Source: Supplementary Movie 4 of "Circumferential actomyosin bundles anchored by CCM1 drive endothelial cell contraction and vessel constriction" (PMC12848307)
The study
The authors use live zebrafish embryos to ask how endothelial cells, which form the vessel wall, set the diameter and length of intersegmental vessels (ISVs) in the trunk as these vessels remodel between 2 and 4 days post fertilisation (dpf).

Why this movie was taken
It follows one venous ISV (vISV) at 3–4 dpf so that individual cells can be tracked by their boundaries. No treatment is mentioned. The reporter is EGFP-UCHD, which labels actin in endothelial cells, both at cell-cell junctions and in the cell cortex; it is shown in inverted grey, so darker means more signal. The two panels are the same vessel, split in depth and projected: most likely front side left and back side right, as in the related figure. A vISV joins the dorsal longitudinal anastomotic vessel (DLAV) dorsally and the posterior cardinal vein ventrally; neither is labelled in the frames. The printed clock runs from 00h00m to 15h30m over 32 frames, about 30 min apart. Scale bar 20 µm.

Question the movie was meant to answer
How do the endothelial cells of a venous ISV behave over this period?

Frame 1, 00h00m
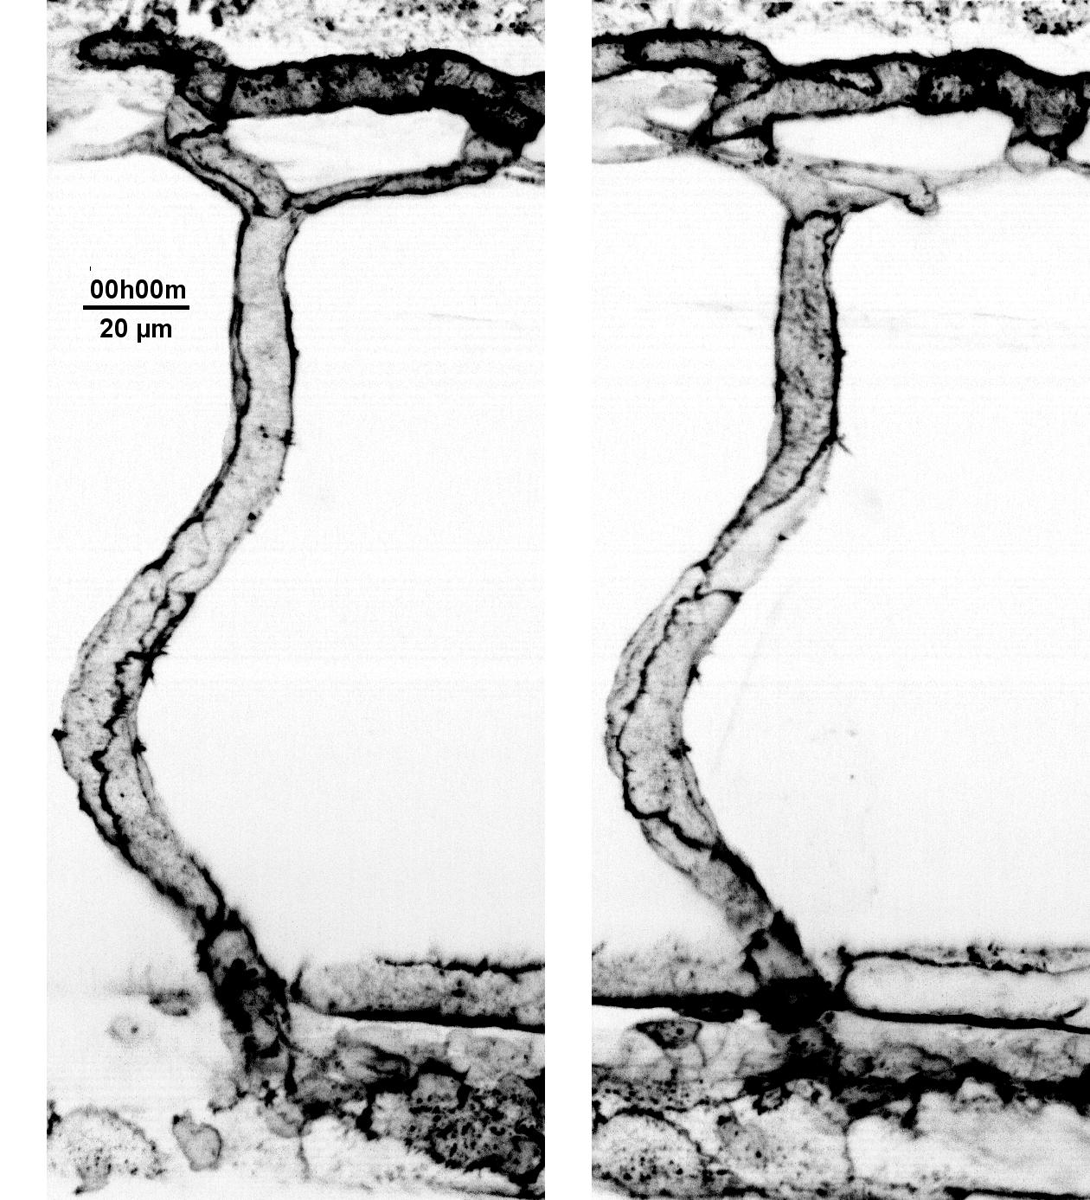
This intersegmental vein is an open, multicellular tube whose endothelial cells share the wall through actin-rich junctions. It normally drains blood ventrally from the DLAV to the posterior cardinal vein, passing beside the dorsal aorta, which is probably the long horizontal tube near its base. The cells must keep the wall sealed while they change shape, slide past one another, divide or leave; together, cell number, size and arrangement could set the vessel's diameter and length. EGFP-UCHD marks junctional and cortical actin, so cell outlines can be followed, although nuclei and blood flow cannot.

At the start the vein is already about 10–13 µm wide and joins the DLAV through two dorsal branches. Along the curved middle stretch, wavy junctions run lengthwise on both faces, showing elongated cells lying side by side around the lumen. Further dorsally, a darker cell surface on the probable back face tapers ventrally between neighbours, whereas the front face is paler, so cells differ in cortical actin or reporter level. Short spikes on the outer wall suggest small filopodia. Signal is strongest at the base, perhaps from actin-rich or overlapping cells. The question is whether these cells hold position or rearrange; one frame cannot give direction.

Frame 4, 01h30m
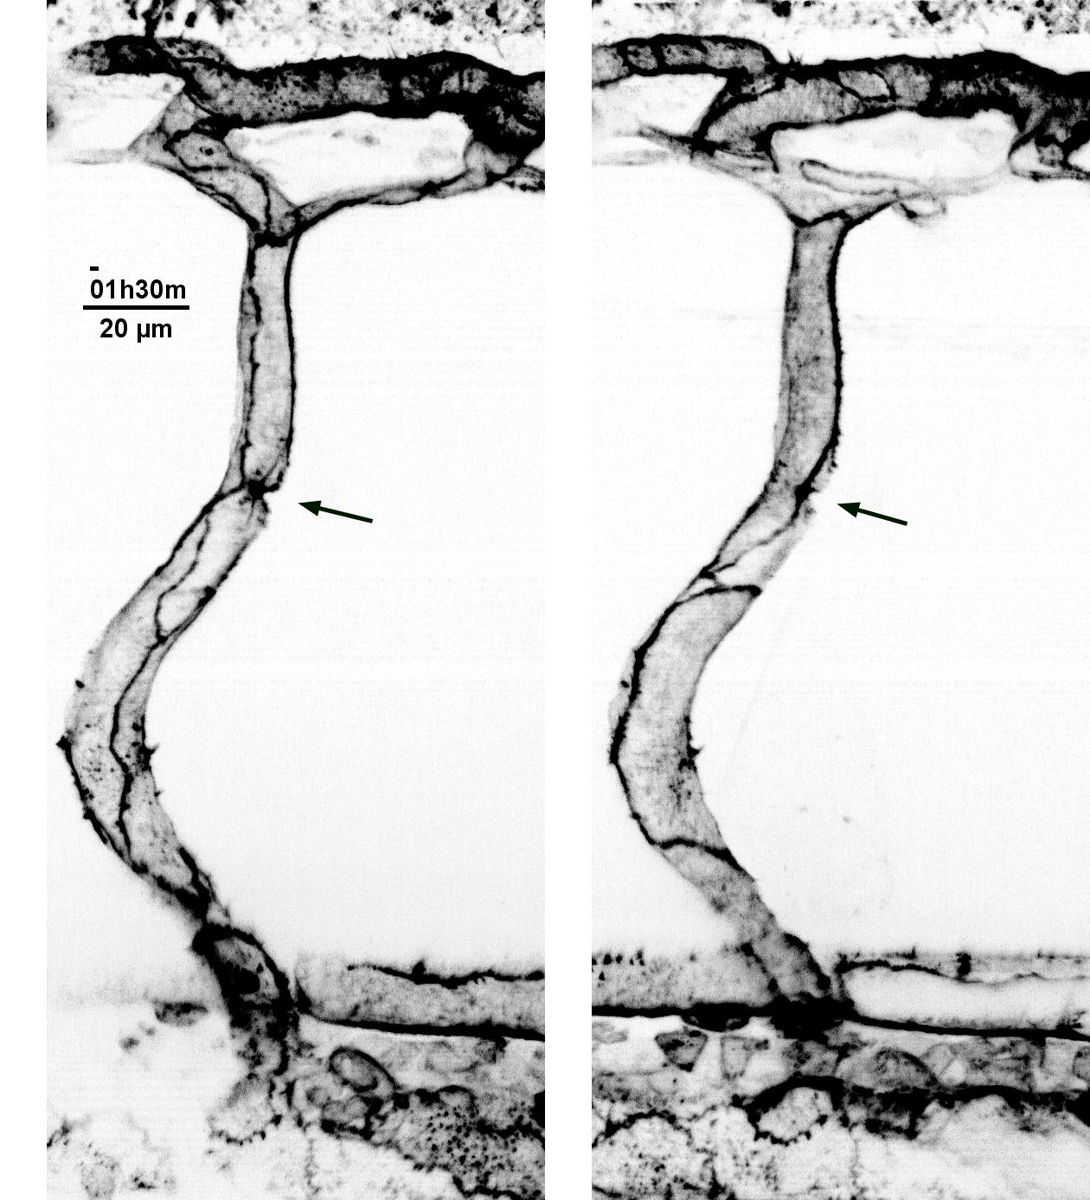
One wall cell on the dorsal half of the vein is probably dividing. At 01h00m its pale surface ran uninterrupted along the front face; by 01h30m an actin-dense spot, marked by the authors' arrow, pinches it, with a notch in the wall and new boundary-like lines meeting there. This sudden change fits a cytokinetic ring closing across the cell's long axis, placing the daughters end to end while their junctions keep the wall sealed. Nuclei are unlabelled, so a local junction rearrangement remains possible; two separate outlines persisting later would support division.

More gradually, neighbouring cells reshape their contacts. Along the middle bend, jagged junctions become straighter, probably as actomyosin tension and the settling of overlapping edges smooth them. One cell spreads across the back face as its side border reaches the outer bend and its ventral border becomes more transverse. The vein keeps roughly the same width and both dorsal branches, so cells can rearrange without an obvious change in calibre.

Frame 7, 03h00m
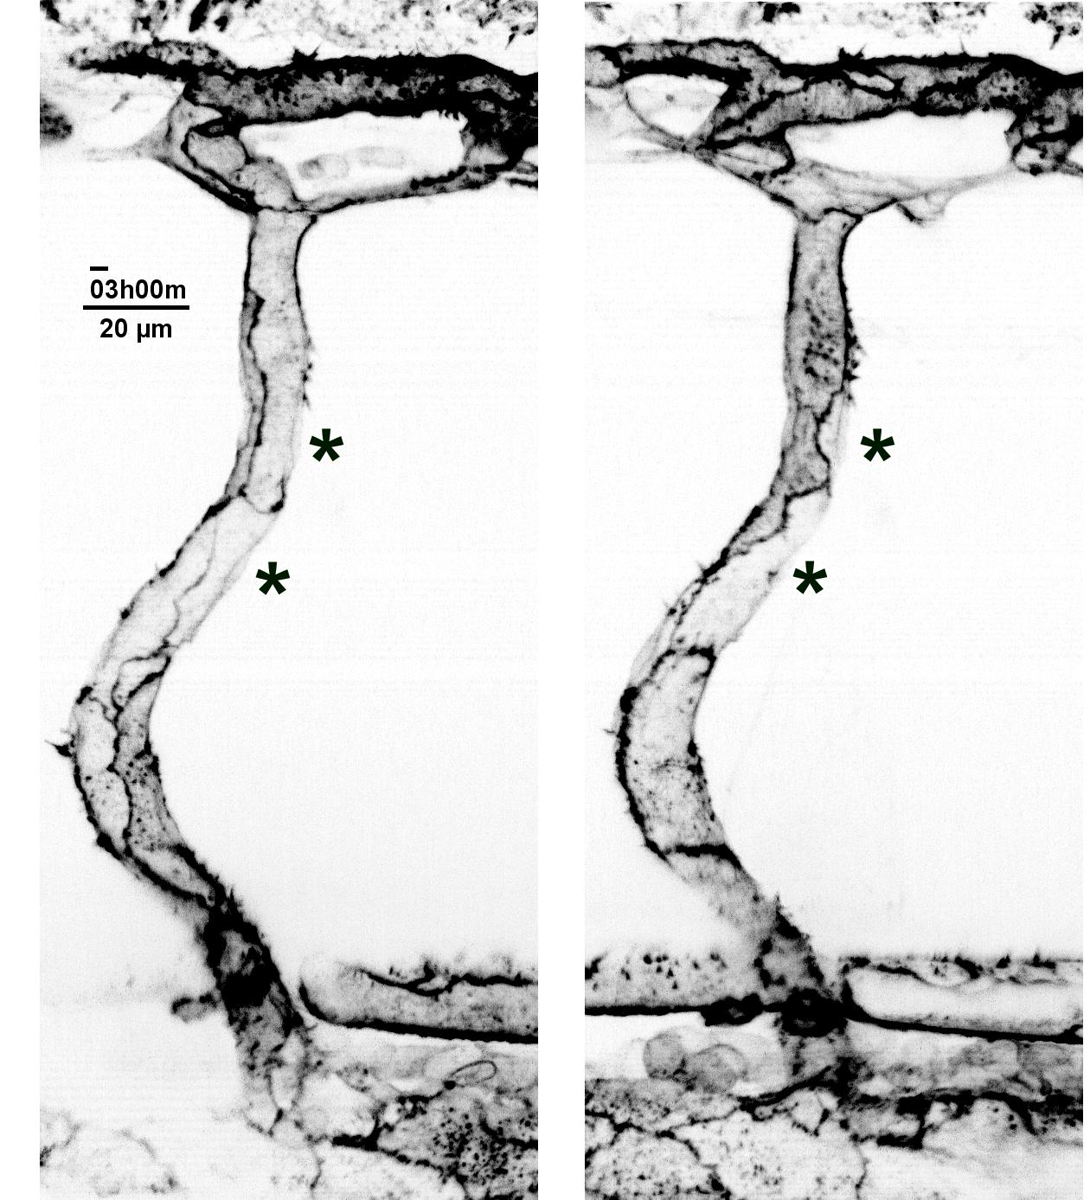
The first division now looks complete, and a second wall cell probably divides at the bend. Two outlines persist where the first actin spot closed, with a thin transverse junction between end-to-end daughters marked by the authors' asterisks.

The second event is unmarked. At 02h00m the cell along the outer bend darkens two- to fourfold while its inner neighbour barely changes, fitting a mitotic rise in cortical actin. By 02h30m it is pale again, and an actin-dense transverse band splits its formerly uninterrupted front face; a thinner border remains at 03h00m. In multicellular tubes, actin gathers in the division plane and the lumen stays open (PMC4610218). Nuclei are unlabelled, so both divisions remain inferred.

Meanwhile the first ventral daughter extends down the vein, while the back-face bend cell's dorsal border retreats by about 12 µm and its ventral border stays nearly fixed. The first dorsal daughter pushes a lobed edge around the back face, narrowing the darker cell there. Protrusion over neighbours, coupled to junction remodelling, could explain both shifts without opening the wall. Front-face bend junctions are jagged again, and spikes and surface puncta suggest active cortical actin.

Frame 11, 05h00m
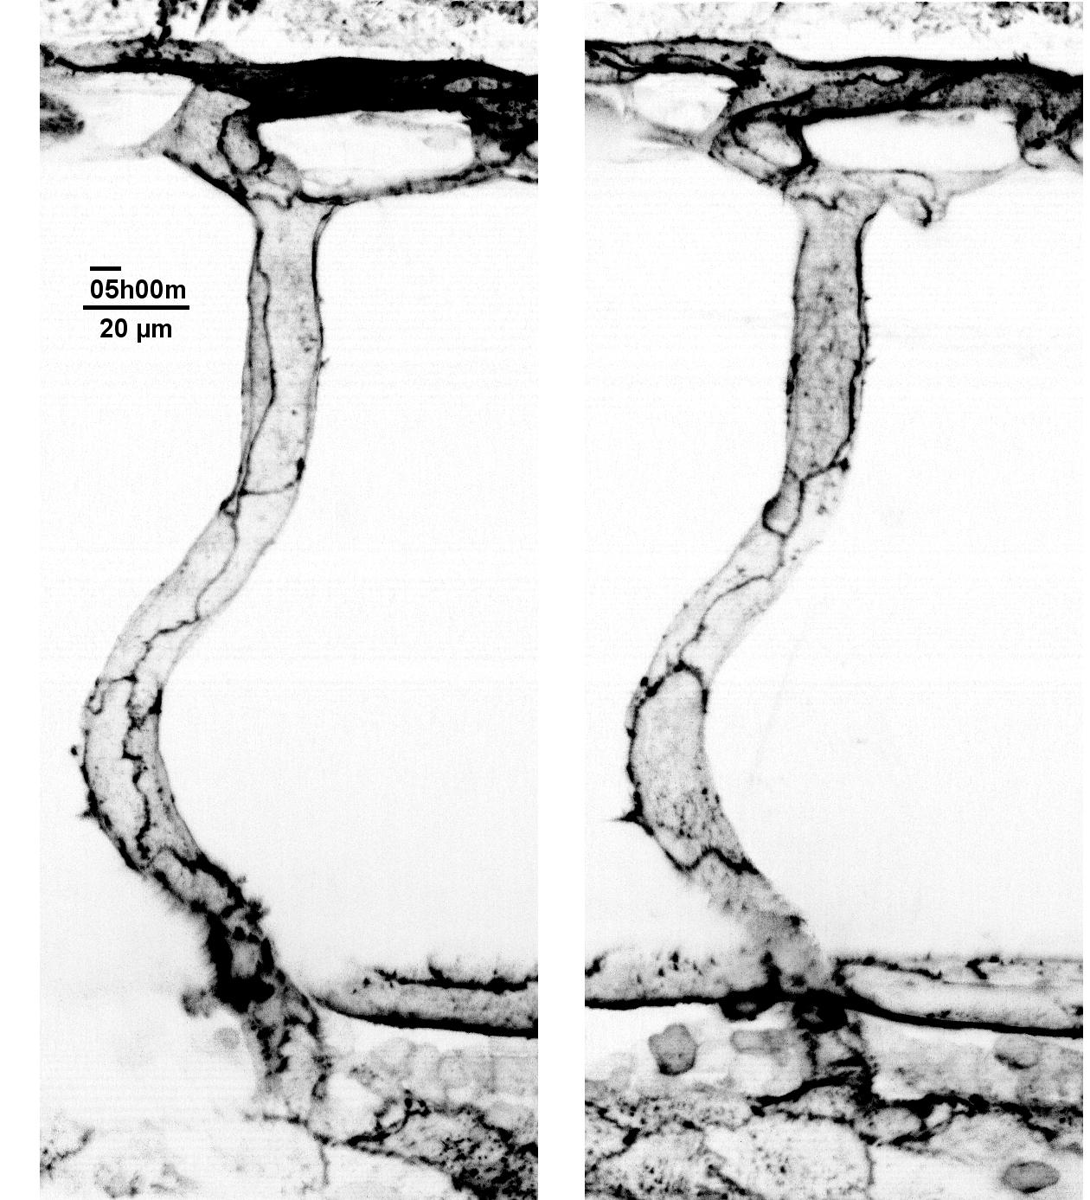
Cells along the dorsal half now trade territory around the circumference. The darker back-face cell regains the full width there: its side border still zigzags at 04h00m, then shifts outward by 05h00m, so the dorsal daughter's lobed advance was only temporary. The dark cell's tapered ventral tip is now a short, rounded tail, and the dorsal daughter seems largely confined to the front. The transverse junction between these daughters persists, as does the newer border across the outer bend, supporting both divisions.

Further ventrally, the first ventral daughter narrows on the back face as a side neighbour, probably the dorsal daughter of the second division, apparently wraps around the wall and moves their lengthwise junction inward. The back-face bend cell's dorsal border stops its earlier fast retreat and becomes rounded.

The dorsal segment widens from roughly 11 to nearly 14 µm, while the bend hardly changes. Local widening alongside cell spreading around the tube suggests that added cells or shape change contribute to calibre, though pressure could stretch the wall too. Dorsal spikes and puncta decline as junctions smooth, perhaps marking a lull in protrusion; bend junctions stay jagged.

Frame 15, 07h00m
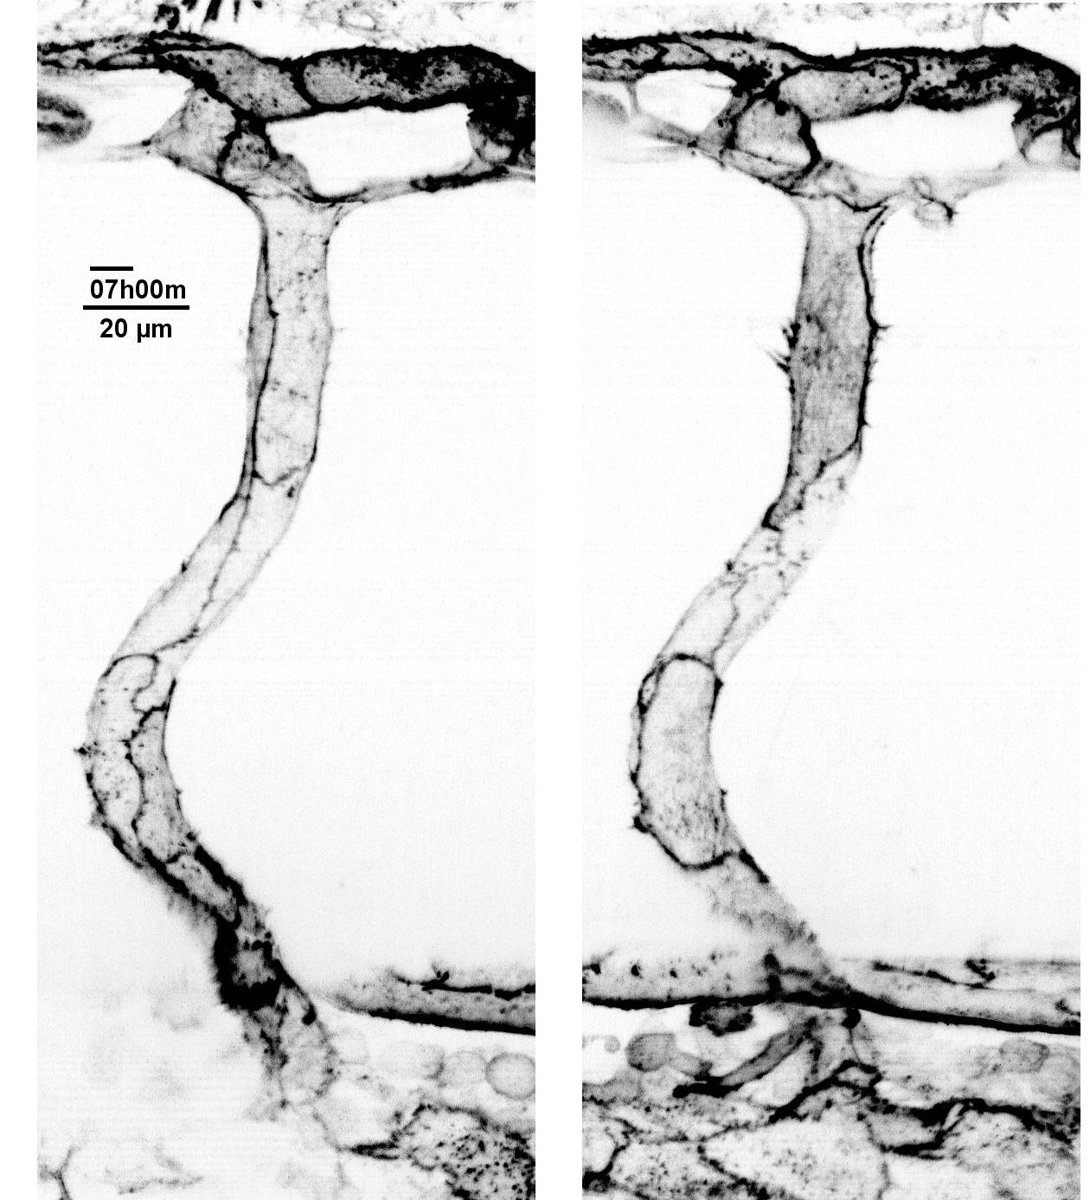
The endothelial cells keep exchanging wall area while the dorsal segment widens a little more, to about 15 µm, and the bend keeps its calibre. At the bend, the front-face cell, probably the ventral daughter of the second division, extends dorsally by about 4–5 µm and its border with its presumed sister settles into a smooth arc. On the back face the outer-bend border shifts inward, leaving a narrow strip where the front cell has probably wrapped around. The back-face bend cell creeps dorsally by only about 2 µm, so its earlier retreat has not resumed.

Further dorsally, the dark cell loses its narrow neck: its tail becomes a broad taper, while its strip on the front face thins. The first daughters' transverse junction persists and grows rounded. Several lengthwise junctions straighten, consistent with tension or relaxing overlaps. Spikes reappear on the dark cell from about 06h30m, so the protrusive lull was brief.

Two actin-rich swellings in the aortic floor at 05h00m give way to dark or elongated cells just beneath those sites. They could be endothelial cells bending out to become blood progenitors (PMC6105311), although a depth shift around 05h30m and the unlabelled identity of these cells leave this a guess.

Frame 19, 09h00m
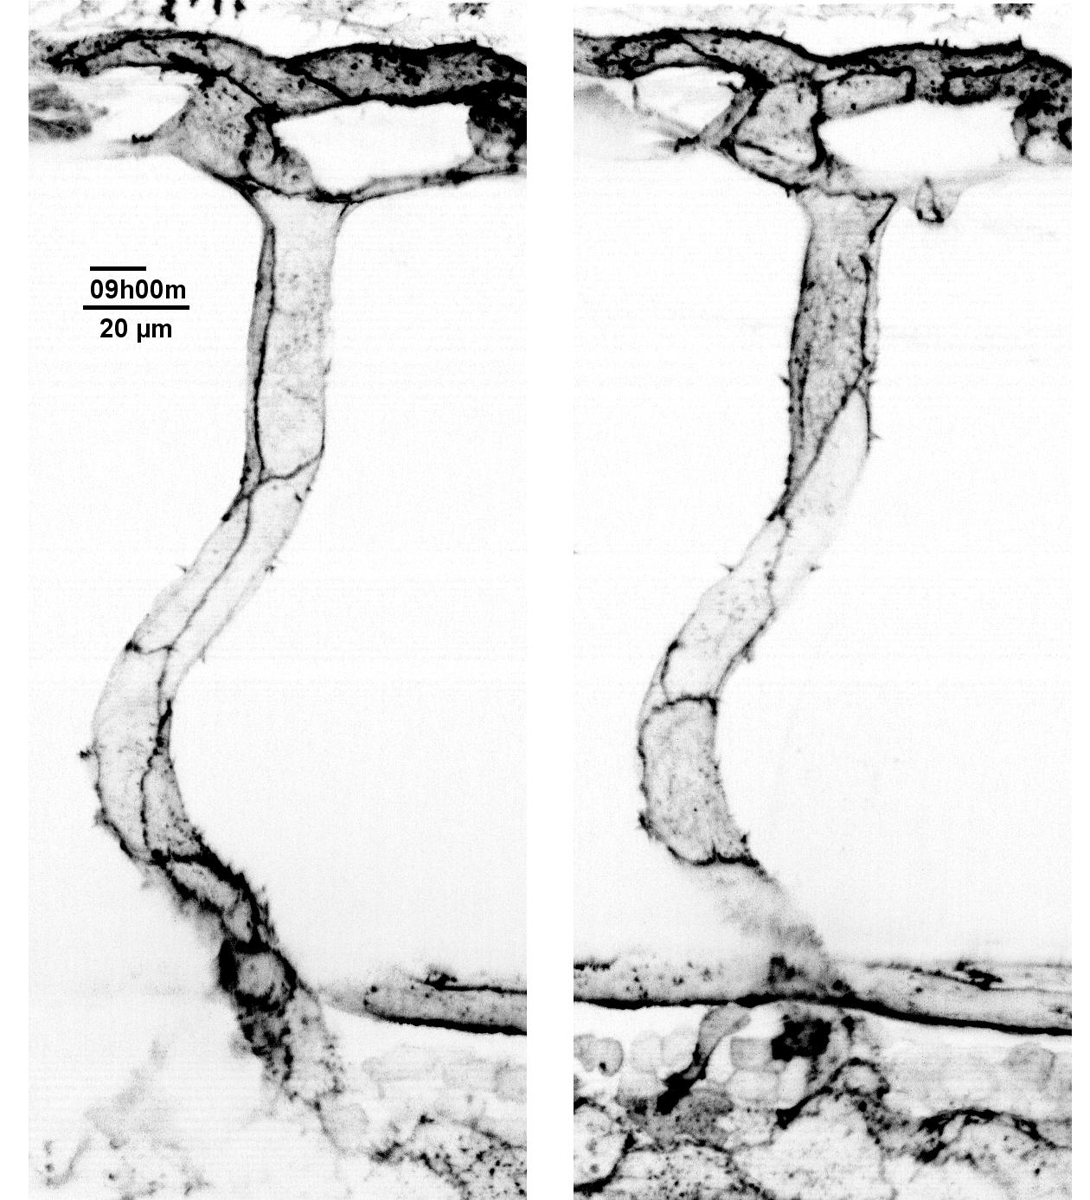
The endothelial cells rearrange in a coordinated way around the bend while the vein's calibre stays close to constant. The back-face bend cell, which had crept dorsally, resumes its ventral retreat: its dorsal border moves about 8–9 µm at a steady pace while its ventral border barely shifts, so it shortens again. The cell dorsal to it advances into that territory, keeping the wall closed. On the front face, the pale bend cell spreads toward the inner curve, and the jagged junctions there settle by 08h00 into one smoother lengthwise border. Its darker inner neighbour, perhaps the same retreating cell wrapped round, becomes a wedge.

Further dorsally, the first ventral daughter pushes dorsally along one side of the back face by about 11 µm, turning the dark cell's stepped end into a long oblique border, while the transverse junction between it and its sister stays. Protrusion combined with junction remodelling probably drives both exchanges, though passive yielding to a pulling neighbour is possible.

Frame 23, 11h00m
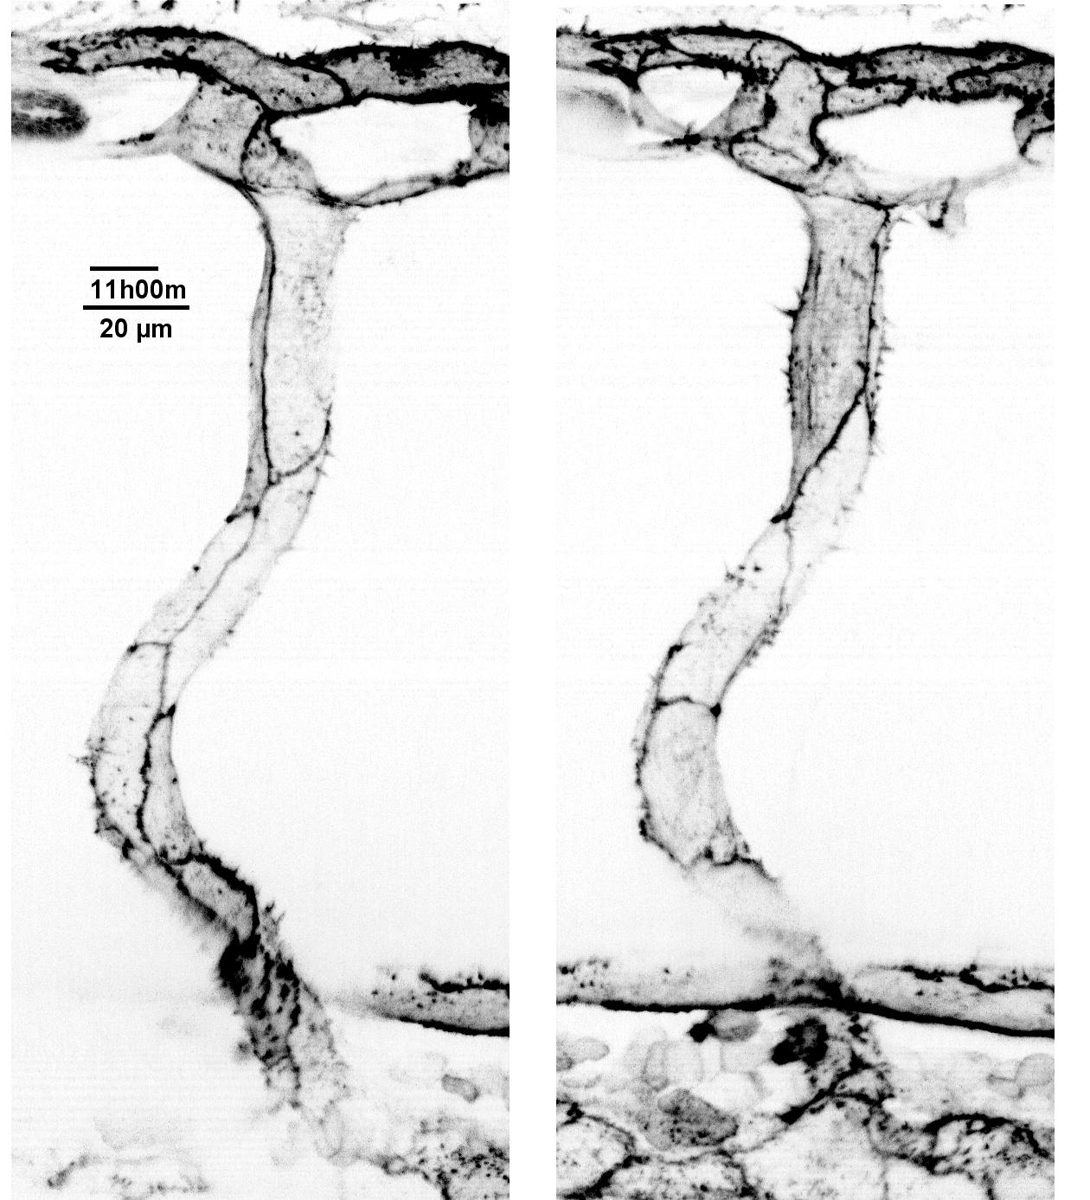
The vein enters a quieter phase: its endothelial cells mostly hold their places while their edges stay active. The back-face bend cell stops retreating, as both its end borders shift by only about 1 µm, and the dark cell's oblique border ends where it began. The first daughters' junction and the border between the presumed second pair persist. Halting without drifting back suggests that protrusion and tension between neighbours are balanced for now.

Small exchanges continue. The side neighbour's pointed dorsal tip shortens by about 4 µm and rounds, while on the front face the dark cell's tail broadens into a triangle there. Nearer the DLAV, one back-face cell at the branch gradually narrows.

By 10h30–11h00 the dark cell shows lengthwise streaks. Some could be actin bundles bearing axial tension, but one lies in register with the front-face junction and may be showing through the depth split. Spikes multiply along the dorsal half and small actin-rich loops form at the bend cell's ventral corner, so protrusion persists without net migration. The dorsal segment is now about 15 µm wide wall to wall, over a third wider than at the start, while the bend is not.

